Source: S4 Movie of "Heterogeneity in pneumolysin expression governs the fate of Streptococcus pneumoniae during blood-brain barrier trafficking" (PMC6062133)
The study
The authors infect human brain microvascular endothelial cells (hBMECs), a blood-brain barrier model, with Streptococcus pneumoniae (SPN) and follow the bacteria inside the cells, asking what part the pore-forming toxin pneumolysin plays in their fate.

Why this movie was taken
It is one of two live recordings following bacteria that were ubiquitin-positive and LC3-negative when tracking began. Wild-type SPN are stained with the DNA dye DRAQ5 (white); the paper also measures hBMEC nuclei in this signal. The hBMECs stably express mStrawberry-ubiquitin (red, label mStw-Ubq) and GFP-LC3 (green, an autophagosome marker). Four panels: merged (top left), mStw-Ubq (top right), GFP-LC3 (bottom left), DRAQ5 SPN (bottom right). The white arrowhead is not explained in the caption; it presumably marks the tracked bacterium. Laser scanning confocal, starting at 6 h post infection, one frame per 10 min; printed clock 0 to 240 min. Scale bar 1.5 µm.

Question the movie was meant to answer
What happens over time to the ubiquitin, LC3 and bacterial signals at the tracked bacterium?

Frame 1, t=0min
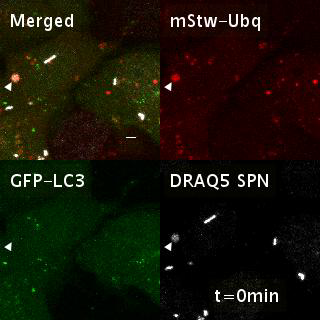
Brain microvascular endothelial cells are dealing here with pneumococci they took up at least some hours ago. Internalised bacteria normally sit in endocytic vacuoles. Pneumolysin can perforate that membrane, and in other infections the damaged vacuole or exposed bacterium is then coated with ubiquitin. Adaptor proteins can bind this coat and recruit LC3-bearing autophagosome membrane, which leads to lysosomes; ubiquitin can also mark targets for proteasome-linked disposal. The movie asks what becomes of a bacterium that has ubiquitin but no LC3.

At 6 h post infection, the bacterium by the arrowhead is in that state: mStrawberry-ubiquitin is concentrated over a round body roughly 1.3 µm across, while GFP-LC3 there stays close to the cytosolic level. The cell can form LC3 structures, since puncta lie elsewhere in its cytoplasm, so the reporter is not simply failing. The tracked bacterium's DRAQ5 signal fills the same round outline but is dimmer and more diffuse than in the compact, bright rods and pairs nearby, most of which lack an obvious ubiquitin coat. Its DNA may already be dispersing as the bacterium is damaged, though poorer staining or focus could also dim it. Ubiquitin spots without bacteria are probably other cellular cargo or aggregates.

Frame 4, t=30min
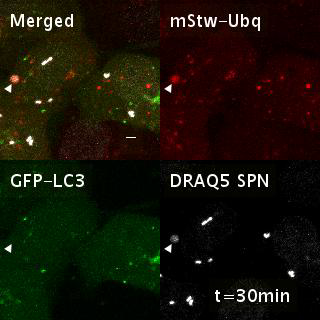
The host cell keeps the tracked pneumococcus in the same state for half an hour: ubiquitin stays concentrated on the round body and no GFP-LC3 gathers there in any frame. Autophagosomes in mammalian cells form within about ten minutes once started (PMC11555699), but how long a tagged bacterium waits before that start is another matter. In a companion recording, a bacterium with the same ubiquitin-only label gained LC3 only after more than two hours, so this one could still be waiting. The ubiquitin looks slightly weaker than at the start, but too little to call disassembly. The neighbouring cell does gather brighter LC3 near its edge, away from any obvious bacterium, so LC3 can still be mobilised.

The body's DRAQ5 signal stays spread out and is already slightly weaker, by roughly a sixth, while the host nucleus holds its own DRAQ5 level. This fits a damaged bacterium starting to lose DNA signal. It barely moves, whereas several other bacteria shift or turn by a micrometre or more, probably carried in vacuoles along the cytoskeleton.

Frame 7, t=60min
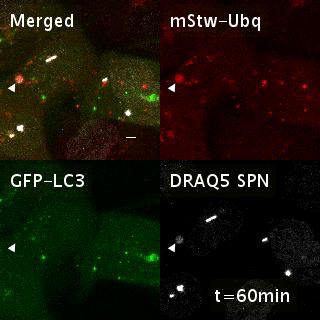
The host cell still holds the tracked pneumococcus in a ubiquitin-positive, LC3-negative state, but the bacterium's DNA signal is now clearly fading. DRAQ5 in the round body is weaker at 50 and 60 min than at 30 min, and a little over half its starting level. The host nucleus does not dim over the same hour, so general bleaching or a lower gain is an unlikely cause. The nearby rod also stays bright, but its signal is at the top of the display range and could hide a modest loss. Ubiquitin remains concentrated there, so the coat outlasts at least part of the DNA signal. Probably the bacterium is leaking or degrading its DNA, but DRAQ5 cannot show which, or whether proteasomes or other enzymes contribute. No GFP-LC3 gathers on it, although puncta form within a few micrometres.

In the neighbouring cell, a ubiquitin patch meets a compact bacterium beside the nucleus by 40 min and stays at one end of it through 60 min. This may be early tagging of a damaged vacuole, or an aggregate lodged alongside. The pair below the rod comes together, then is lost from view, most likely by moving out of the optical plane.

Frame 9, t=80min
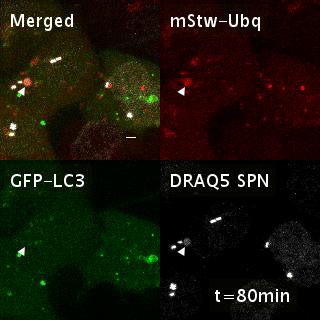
The host cell still keeps ubiquitin on the tracked pneumococcus without enclosing it in LC3 membrane. Its DRAQ5 signal stays faint and diffuse, with no clear further loss since 60 min, so the DNA decline seems slow rather than a sudden burst. Two compact, brightly stained bacteria come into view beside it by 70 min, and one lies almost against it at 80 min. They lack an obvious ubiquitin coat, so tagging looks selective, probably for a damaged bacterium or vacuole.

A GFP-LC3 punctum appears about 2 µm away at 80 min but does not touch the ubiquitin-coated body; it may be an autophagosome handling other cargo. About 8 µm away, beside another nucleus, a small, bright bacterium does have ubiquitin and GFP-LC3 gathered together against one side at 70 and 80 min. Endothelial cells here can therefore bring LC3 to a tagged bacterium while the tracked one stays bare. That bacterium's DNA signal shows no loss so far.

In the neighbouring cell, the ubiquitin patch stays with the perinuclear bacterium as their relative positions change, which favours attachment over chance contact. That bacterium's DNA remains bright, so local ubiquitin has not yet been followed by visible DNA loss there.

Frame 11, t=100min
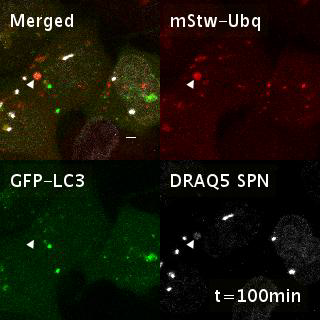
The host cell keeps the tracked pneumococcus coated with ubiquitin while its DNA signal continues to slip. DRAQ5 in the round body is a little weaker at 90 min than at 80 min and weaker again at 100 min, about half its starting level, whereas the host nucleus does not dim. mStrawberry-ubiquitin stays strong, within the range seen since the start, so a shift out of focus would not easily explain the DNA loss. Probably the bacterium's contents are leaking or being broken down inside a shell of tagged bacterial or vacuolar material.

No GFP-LC3 collects on it. A punctum lies about 2.5 µm away on its nuclear side at 90 and 100 min, but does not touch it. The bright bacterium that lay almost against the coated body has moved off without gaining obvious ubiquitin. The distant bacterium with ubiquitin and LC3 against one side keeps both, and its DNA signal is still bright.

In the neighbouring cell, the ubiquitin patch and perinuclear bacterium are over 1 µm apart by 100 min, which weakens my earlier reading of attachment: a passing aggregate or a shed tag is now more likely.

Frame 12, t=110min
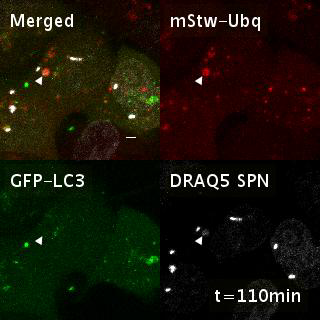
The host cell keeps ubiquitin on the tracked pneumococcus without wrapping it in LC3 membrane, now nearly two hours into tracking. Its DRAQ5 signal is as faint as at 100 min or slightly fainter, so the slow decline is not a one-frame dip. The ubiquitin coat keeps about the same strength.

The coated body moves about 1.4 µm, but the small ubiquitin spots beside it and the cell's nucleus shift in much the same direction. The cell or its cytoplasm probably carried it, rather than motors delivering it to a degradative compartment.

GFP-LC3 puncta have rearranged, with one about 3.5 µm away on the side facing away from the nucleus and only weak, scattered signal nearer. A bright, uncoated bacterium again lies close by without gaining ubiquitin.

In the neighbouring cell, the ubiquitin patch is again within about 1 µm of the perinuclear bacterium, so attachment versus chance proximity remains unresolved.

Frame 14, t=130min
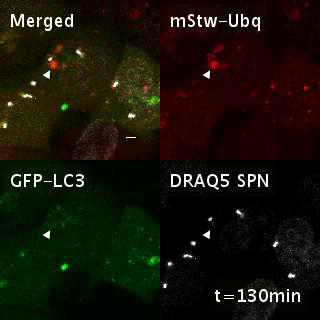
The tracked pneumococcus now shows its weakest DNA signal so far while the host cell's ubiquitin coat persists. DRAQ5 in the round body is still visible at 120 min, at about a third of its starting level, and at 130 min only a trace remains near background. mStrawberry-ubiquitin there is as bright as at any time, and the host nucleus and a bacterium about 1 µm away keep their DRAQ5 signal, so defocus or bleaching is an unlikely explanation for the long decline. One frame cannot show that the loss is complete, because a signal this weak is easily lost in noise. What remains is probably a ubiquitin-tagged remnant of bacterium or vacuole membrane whose DNA is leaking out or being digested.

No LC3 shell forms on the body: the brightest punctum nearby is now more than 6 µm away, and only weak, scattered signal lies closer. This supports DNA loss without a lasting LC3-positive autophagosome, but does not identify the degradative machinery.

In the neighbouring cell, the ubiquitin patch again touches one end of the perinuclear bacterium. Its repeated return makes a loose association more plausible, yet that bacterium's DNA remains bright.

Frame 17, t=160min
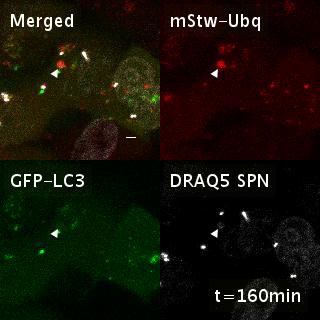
The host cell now brings LC3-positive structures close to the tracked pneumococcus, but none visibly encloses it. A GFP-LC3 punctum is about 2 µm from the ubiquitin-coated body at 150 min, and one lies near its edge at 160 min, partly hidden by the arrowhead. Because no bright LC3 spreads over the coat, this is probably a passing autophagosome, though it could be an early contact. A smaller spot carrying both ubiquitin and LC3 also sits 1.5 to 1.8 µm away on the nuclear side from 140 to 160 min.

Ubiquitin stays concentrated on the body. Its DRAQ5 signal is again faintly visible from 140 to 160 min, so the trace at 130 min was a brief dip. Ubiquitin was strong in that same frame, so noise in a weak signal is more likely than lost focus. The bacterium retains a little DNA signal, about a quarter of that at the start.

A bright, compact bacterium about 4 µm away has an LC3 punctum against one side at 160 min, and faint ubiquitin on the other. One frame cannot separate capture from chance contact. In the neighbouring cell, ubiquitin remains beside the perinuclear bacterium, favouring loose association.

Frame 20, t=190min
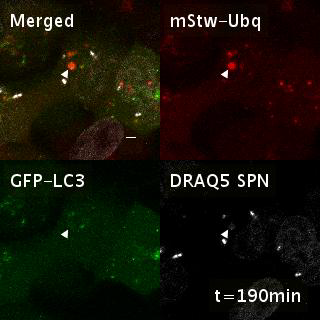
The host cell leaves the tracked pneumococcus ubiquitin-coated and without an LC3 shell: the GFP-LC3 punctum near its edge at 160 min is gone by 170 min, which favours a passing autophagosome over early capture. Weak, diffuse LC3 signal over the body is now about 1.4 times that of the surrounding cytosol. In a companion recording, a captured bacterium gained a clear LC3 ring at two to three times background, so this is at most slight recruitment, or background from the ubiquitin signal.

The punctum touching the bright bacterium lies about 2 µm from it at 170 min and is no longer seen there at 180 min, so that contact was probably chance or brief.

The tracked body keeps a faint DRAQ5 residue, with no clear further loss. A small bacterium on its outer side, lying against a cluster of ubiquitin spots at 160 and 170 min, loses over half its DRAQ5 signal by 190 min. It may be starting a similar decline.

The neighbouring cell's perinuclear bacterium beside the ubiquitin patch also dims, but so does an uncoated cluster in that cell, and the rod near the tracked bacterium's nucleus dims at 190 min. Dimming is therefore not confined to tagged bacteria, and movement out of focus remains plausible.

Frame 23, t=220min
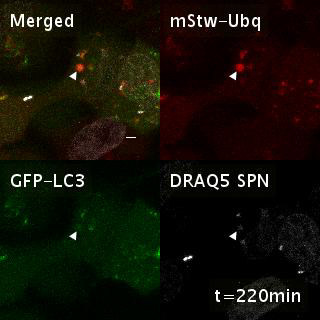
The host cell still keeps the tracked pneumococcus ubiquitin-coated, with no LC3 shell and only a faint DRAQ5 residue, so its remnant looks stable. A weak, diffuse LC3 signal persists over it, well below that of a punctum. Beside it, toward the nucleus, the smaller spot carrying both ubiquitin and GFP-LC3 keeps its place 1.5 to 2 µm away, as it has since about 140 min, while both are carried several micrometres with the cell. The same cell can therefore bring LC3 to tagged material while barely marking this body, so ubiquitin alone does not seem sufficient to recruit it.

The compact bacterium nearby slides past the coated body and loses most of its DRAQ5 signal, mainly between 200 and 220 min, with a hint of ubiquitin from 200 min. The small bacterium among the ubiquitin spots on the body's outer side also stays faint. They could be entering the same fate, but the rod near the nucleus almost vanishes at 220 min while a more distant pair stays bright, so part of this cell may be leaving the focal plane.

In the neighbouring cell, the perinuclear bacterium is little dimmer than at 190 min, which weakens my suggestion of progressive DNA loss there.

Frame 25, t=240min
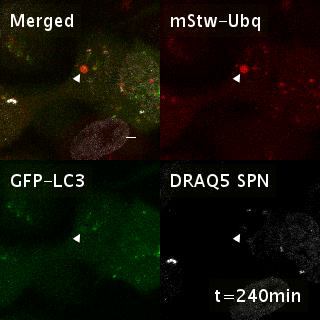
The host cell ends the four hours with the tracked pneumococcus still ubiquitin-coated, without an LC3 shell and nearly emptied of DNA signal. DRAQ5 in the round body falls from faint at 220 min to a bare trace at 230 and 240 min, while mStrawberry-ubiquitin stays strong. The small spot carrying ubiquitin and GFP-LC3 remains about 1.7 µm away without merging.

A nearby bacterium toward the arrowhead side brightens at 230 min and is nearly lost at 240 min, so the dimming I noted around 220 min was probably largely focal, not proof that neighbours share this fate. The last drop in the tracked body could also be partly focal, but its long decline under a lasting coat, while the host nucleus kept its DRAQ5 level, is not easily explained that way.

The sequence fits DNA loss without an LC3 shell, possibly with proteasomes involved. Earlier work links proteasomes to pneumococcal killing in brain endothelial cells (reviewed in PMC7669544), but nothing here tests them. LC3 could also have come and gone before tracking. Quenching of GFP in an acidic lysosome seems less likely, since the LC3 shell in a companion recording stayed bright for over six hours.

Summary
Brain endothelial cells take pneumococci into vacuoles. In other infections, damaged vacuoles or exposed bacteria gain a ubiquitin coat, which can recruit LC3 membrane or lead to proteasome-linked disposal. At 0 min (6 h post infection) the cell already held one round, ubiquitin-coated body with diffuse DNA signal and no LC3, among compact, mostly uncoated bacteria. Its DRAQ5 signal fell gradually, to a little over half by 60 min, about half by 100 min and a third by 120 min, while the host nucleus did not dim. A one-frame dip at 130 min recovered; a residue of about a quarter then held until 220 min and fell to a tenth at 230–240 min. The ubiquitin coat kept its strength throughout. LC3 puncta formed elsewhere and one passed near its edge at 160 min, but none enclosed it; only a weak, diffuse LC3 signal appeared over it late. The body and the host nucleus moved about 10 µm together, so the cell carried it. It most likely lost its DNA by leakage or digestion inside lasting tagged material.

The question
The tracked body kept its ubiquitin, gained no LC3 shell, and lost most of its DRAQ5 signal. The movie answers the first point clearly. It answers the second within its 10-min sampling: 0, 80, 110, 190 and 240 min all show ubiquitin without a shell, although LC3 over the body rose from about the cytosolic level to roughly 1.5 times it after 130 min. In the companion recording of a similar body, a ring of two to three times background formed after about three hours, so late recruitment after four hours cannot be excluded. The third is partly answered. The fall between 0 and 120 min is convincing because the host nucleus does not dim and ubiquitin stays in focus; nearby bacteria are weaker controls because their signal is at the top of the display range. The final drop is weaker evidence because several neighbours also dim, coated or not. This is one body, already faint at the start, so killing, lysis and DNA digestion cannot be separated. Proteasome involvement is untested, as are earlier LC3 contact and any role of pneumolysin.

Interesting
1. The tracked body is already about 1.3 µm wide with DNA spread through it, while neighbouring rods are narrower. The ubiquitin-coated body in the companion recording is also rounded and diffuse at the start. The bacterium may have lost its wall and swollen, or released DNA into its vacuole. I am moderately confident of the shape, not the cause. Cell-wall and vacuole-membrane markers, correlative electron microscopy and an autolysin mutant would test this.

2. The ubiquitin-coated body does not visibly shrink as its DNA signal falls. In the companion recording the DNA signal also begins to fall before LC3 arrives, so LC3 may not be needed to start the loss. The tag may sit on vacuole membrane or resistant bacterial remnants, so ubiquitin could outlast a dead bacterium. I am fairly confident of the persistence, less so of the comparison, which rests on two bodies. Galectin-8, a bacterial surface label and a viability reporter, with and without proteasome inhibitor, would help.

3. LC3 joins some tagged material and not other. From about 140 min, a small spot with both ubiquitin and LC3 lies 1.5–2 µm from the tracked body. About 9 µm away, a bacterium carries ubiquitin and LC3 against one side from 70 min yet keeps its DNA signal until it nears the edge of view after 140 min. Ubiquitin chain type or adaptors may decide which target gains LC3; in epithelial cells, pneumococci in autophagosomes carry K63 chains and cytosolic ones K48 chains (reviewed in PMC7669544). I am fairly confident of the overlap, not its cause. Chain-specific probes and tagged p62 or NDP52 would test it.

